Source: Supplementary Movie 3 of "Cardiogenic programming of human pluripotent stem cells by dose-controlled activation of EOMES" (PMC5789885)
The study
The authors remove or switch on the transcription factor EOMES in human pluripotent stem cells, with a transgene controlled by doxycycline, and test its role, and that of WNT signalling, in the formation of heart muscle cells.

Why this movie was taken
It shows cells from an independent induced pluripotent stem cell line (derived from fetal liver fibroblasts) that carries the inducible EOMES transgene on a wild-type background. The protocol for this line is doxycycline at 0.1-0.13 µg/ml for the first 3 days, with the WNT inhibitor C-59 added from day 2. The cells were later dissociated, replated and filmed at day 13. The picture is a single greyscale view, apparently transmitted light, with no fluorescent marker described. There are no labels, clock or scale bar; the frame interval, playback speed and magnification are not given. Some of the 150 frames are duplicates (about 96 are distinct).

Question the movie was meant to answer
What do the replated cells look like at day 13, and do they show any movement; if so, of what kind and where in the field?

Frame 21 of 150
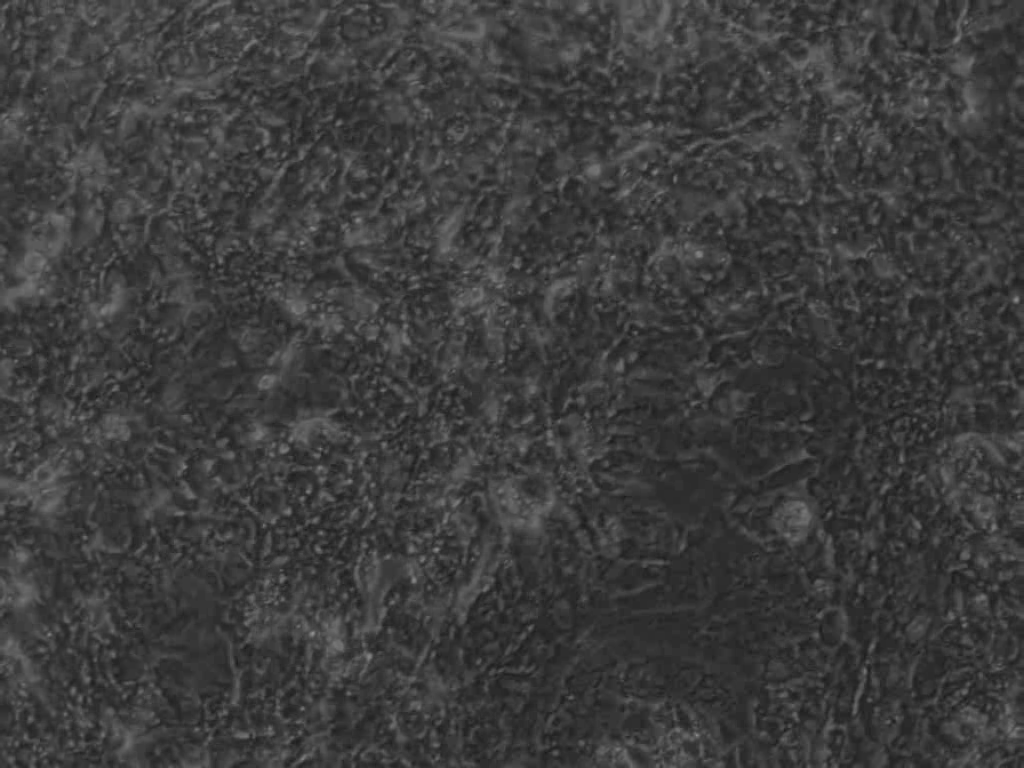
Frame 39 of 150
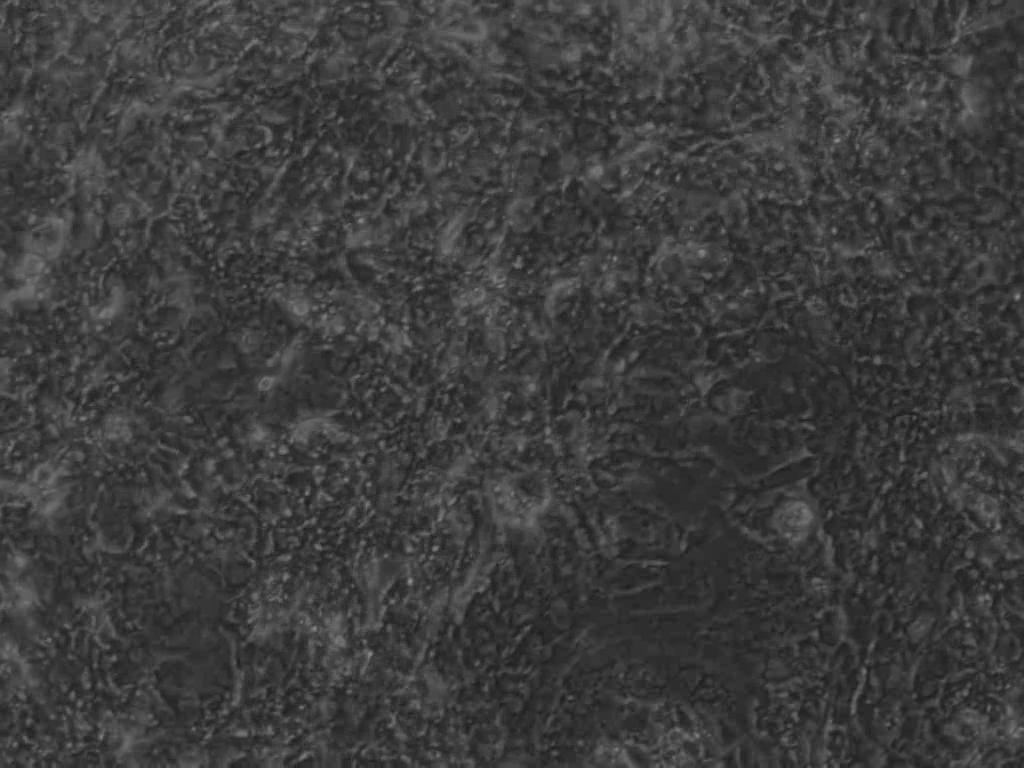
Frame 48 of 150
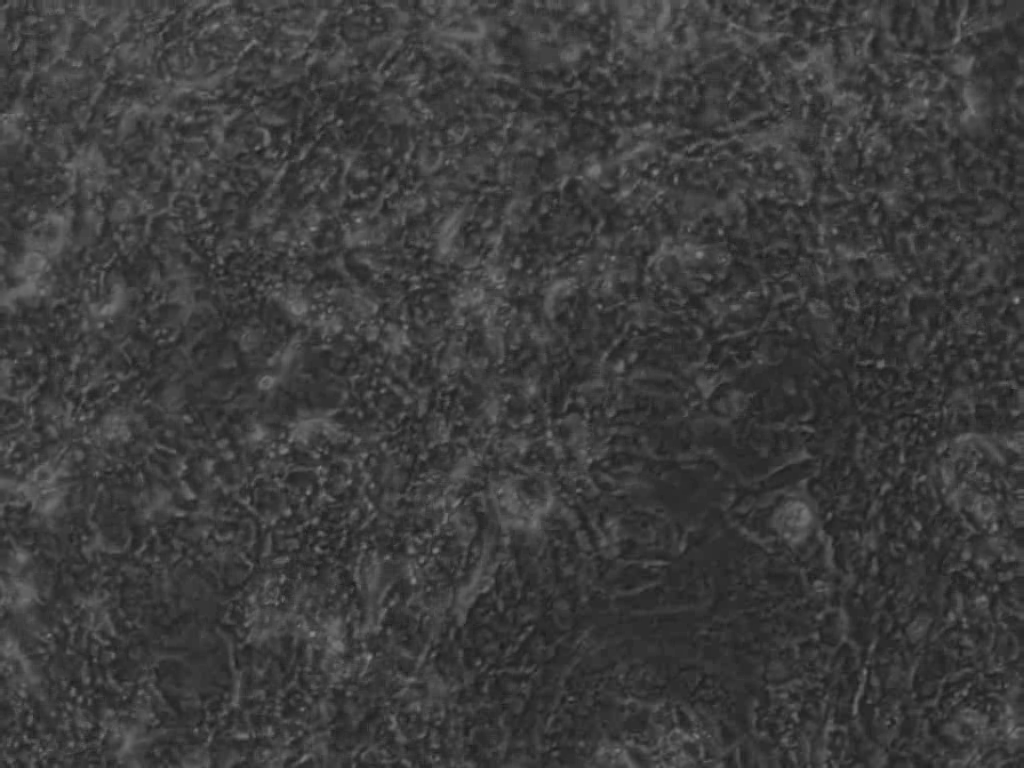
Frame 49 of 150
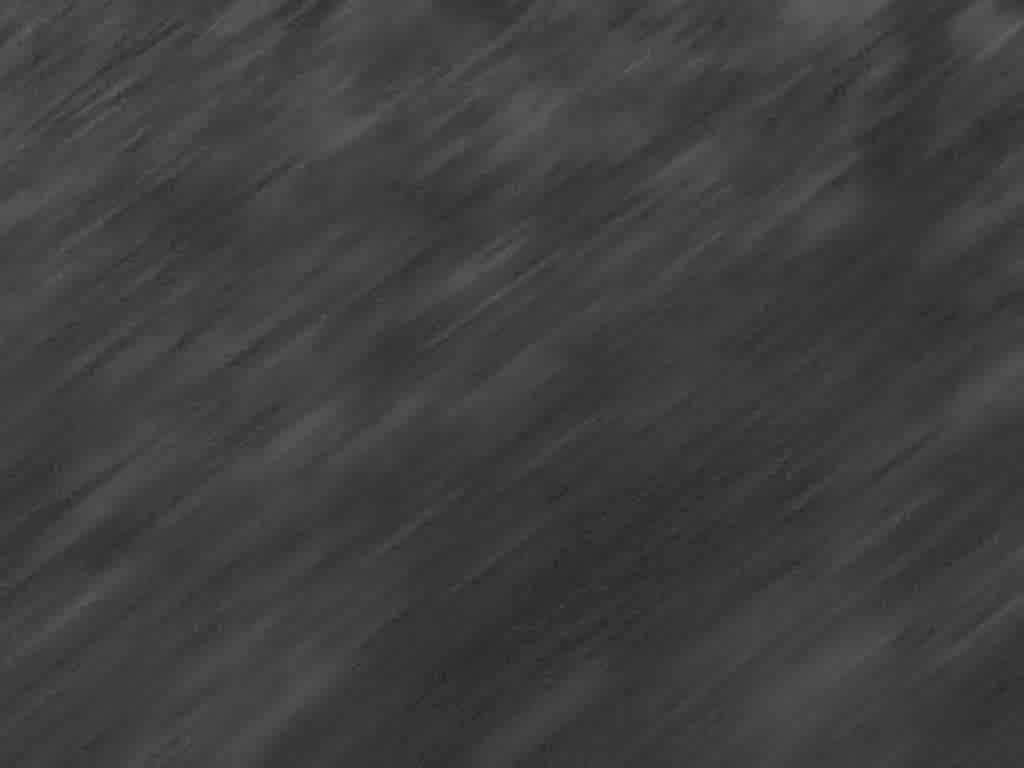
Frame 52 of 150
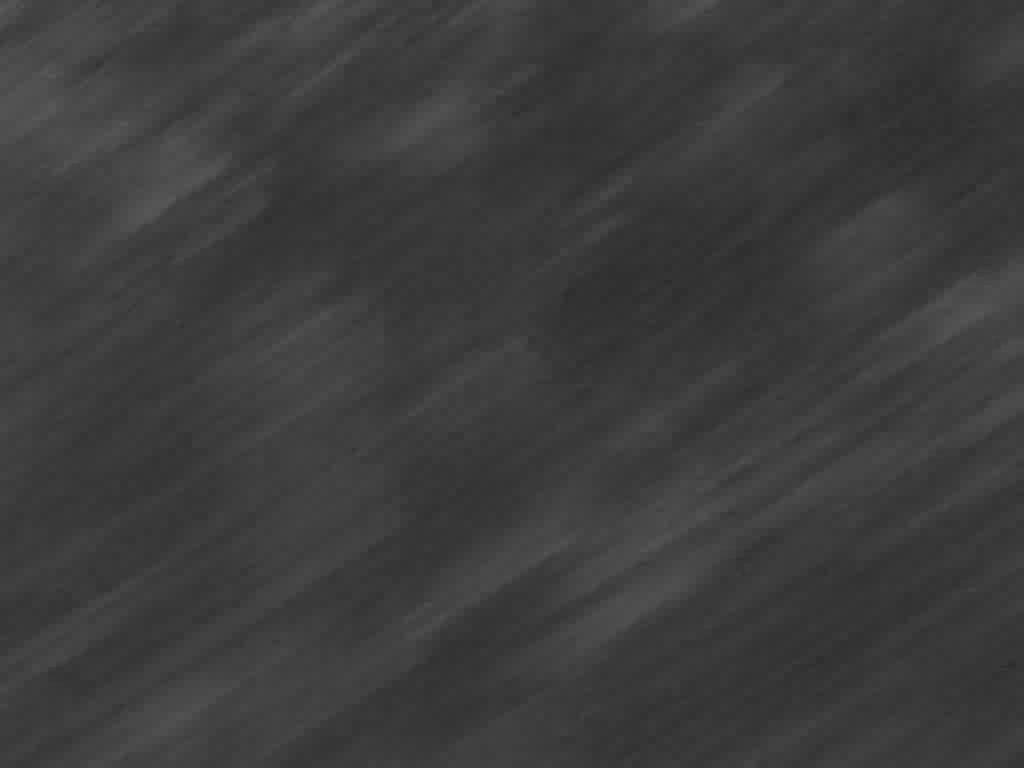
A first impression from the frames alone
Beat onsets in separate regions fall close to one 32-frame timetable, with only the second region late. The noted onsets are 5 and 37 (first region), 71-72 (second), 101-102 (third) and 133 (last). Extending the first region's 32-frame interval predicts 69, 101 and 133. The third and last regions fit within about half a frame, and the second is late by about 2-3 frames. The interval into the second region is long (about 34.5) and the one out of it short (about 30), as a location-dependent delay on a constant rhythm would give. A pacemaker that had slowed would normally shift all later beats. Independently paced areas would be unlikely to fall on the same timetable three times. Inference: the replated sheet is probably one coupled unit, and excitation may reach the second region later, or force may develop later there. Duplicated frames limit timing to about 1-2 frames, so the lag could be ordinary beat-to-beat variation.

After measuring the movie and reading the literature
Four spots of heart sheet share one rhythm
As the microscope moved over one sheet of lab-grown human heart muscle cells, four separate spots beat close to a single shared timetable, with one spot about a tenth of a beat late; a slow wave across the sheet or ordinary rhythm wobble explains the delay about equally well.

This movie cannot show two regions at once, so coupling and a fixed delay stay untested. What it shows is five beats in four patches of one replated cardiomyocyte sheet.

Tissue motion against each patch's resting state gives contraction onsets at frames 4.5 and 36.4 in the first patch, then 71.2, 101.3 and 132.2. Extending the first patch's 31.9-frame interval, the later patches are late by 3.0, 1.2 and 0.2 frames. The second patch is the latest by every measure used, including relaxation, although the size varies from 1.6 to 3.8 frames. The observation is confirmed, with the third patch often about one frame late too. Apparent duplicate frames occur only while the tissue rests, so they probably reflect compression and not lost time. Onsets at 37 and 133 fall on compression refreshes, but the motion is real.

Three of three later patches lie within 3 frames of one grid. With equal periods and random phases that happens in about 0.7% of trials. One shared rhythm is therefore likely, though one interval defines the grid and each later patch gave one beat.

Why is the second patch late? Two explanations are about equal. The first is a wave. Stage movements place the second patch right and up of the first, the third below it, the fourth back up and left. After correcting for row-by-row camera readout, contraction starts lower in three of four patches and further left in three of four, weakly in one. That predicts the order of the lags, but only half of the largest, and the first patch's two beats disagree vertically. Pulling by neighbours can imitate such gradients, and mechanical onset need not follow electrical order (PMC7511828). Slow conduction is known: about 35 mm/s at day 18 (PMC5339708). This movie has no scale or clock.

The second is a wandering rhythm. At 3% variation (PMC6773847) a 3-frame departure is common (38%), but the swing from 34.9 to 30.1 frames is rare; at 5-7% it is plausible. Fixed views in the other movies are mixed: steady in Movie 2, up to 2 frames' difference in a noisier Movie 1. Pacemakers that relocate are known (PMC8920264). The argument that a slowed pacemaker would shift all later beats fails, since the next intervals were shorter.

The source paper gives no spatial timing. This is a modest new case of known behaviour. Wide-field calcium or voltage recording over many beats would decide it.

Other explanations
For the lag:
(1) Ordinary beat-to-beat variation or pacemaker relocation, about 45%. For: at 3% CV (mean for hiPSC clusters, PMC6773847) a grid departure of 3 frames or more occurs in 38% of simulations; Movie 1's fixed view differs by up to 2 frames between intervals (noisy), which approaches the first reader's own refuting condition; pacemaker sites move between beats in such cultures (PMC8920264); B's beat is longest at half height (9.2-9.7 against 8.2-8.8 frames in A), as a truly longer interval might give, or B may simply differ. Against: the swing from 34.9 to 30.1 frames has p=0.0004 at 3% CV, 0.03 at 5%, 0.13 at 7%; Movie 2's last stop varies by <=0.25 frame in 17. The first reader's argument that a slowed pacemaker would shift all later beats does not exclude this, because the later intervals (30.1, 30.9) are shorter.
(2) Timing artefact, about 10%. Refresh and shutter effects are under one frame. Lost frames in a move would shorten an interval, so could affect C and D but would not lengthen B; no timestamps to check.
For the shared rhythm:
(3) Independently beating regions, about 10%: p=0.007 by chance.
(4) Stage movement triggers or resets the beat, about 5%: first motion follows the end of the moves by about 14, 9 and 9 frames; A's 32-frame interval had no move before it. The equal waits in C and D mean it is not excluded.

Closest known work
NEAREST: PMC5339708 (opened, passages): MEA study of hESC-CM monolayers; a pacemaking region drives the sheet, approximately 35 mm/s at day 18 rising to 120 mm/s at day 28. Same: one slow wave across a young monolayer. Differs: electrical, simultaneous, calibrated; other line and protocol. What is left as new is only the same kind of behaviour, suggested from video, in one day-13 replated EOMES-programmed sheet.
PMC7511828 (opened, passages): hiPSC-CM sheet by MEA and motion vectors; excitation crosses unidirectionally but mechanical onset need not follow the electrical order; 0.19-0.23 m/s at days 44-66. Counts against reading our mechanical onset as activation.
PMC9299844 (opened, passages): grid-wise contraction start times in hiPSC-CM monolayers near-synchronous (IP90 20-38 ms).
PMC8920264 (opened, passages): pacemaker site moves between beats in 2D stem-cell cardiomyocytes; supports the main rival.
PMC6773847 (opened, passages): interval CV about 3% in hiPSC-CM clusters, not sheets.
PMC9541716 (opened, passages): murine cultures; irregular intervals correlated with changes in activation pattern.
PMC8178324 (search result only): synchronous beating of hES-CM clusters.

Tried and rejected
- 'Duplicate frames limit timing to 1-2 frames': not supported; near-static frames occur only at rest.
- Bottom-first onset as clean proof of a wave: weakened; the rolling shutter gives the same sign and A's two beats disagree.
- Left-to-right spread in all fields: fails in C.
- A lag of fixed size: fails; B's lag falls to 1.6-2.2 frames at 75% rise and rises to 3.8 at half relaxation.
- Overlap between fields to place them on one map: none detectable.
- Exact positions from stage moves: registration fails in the fastest blurred frames.
- Repeating the grid test in Movie 2: phase ambiguous between stops.
- Converting to speed: no frame rate or scale found; the figure given is an assumed illustration.

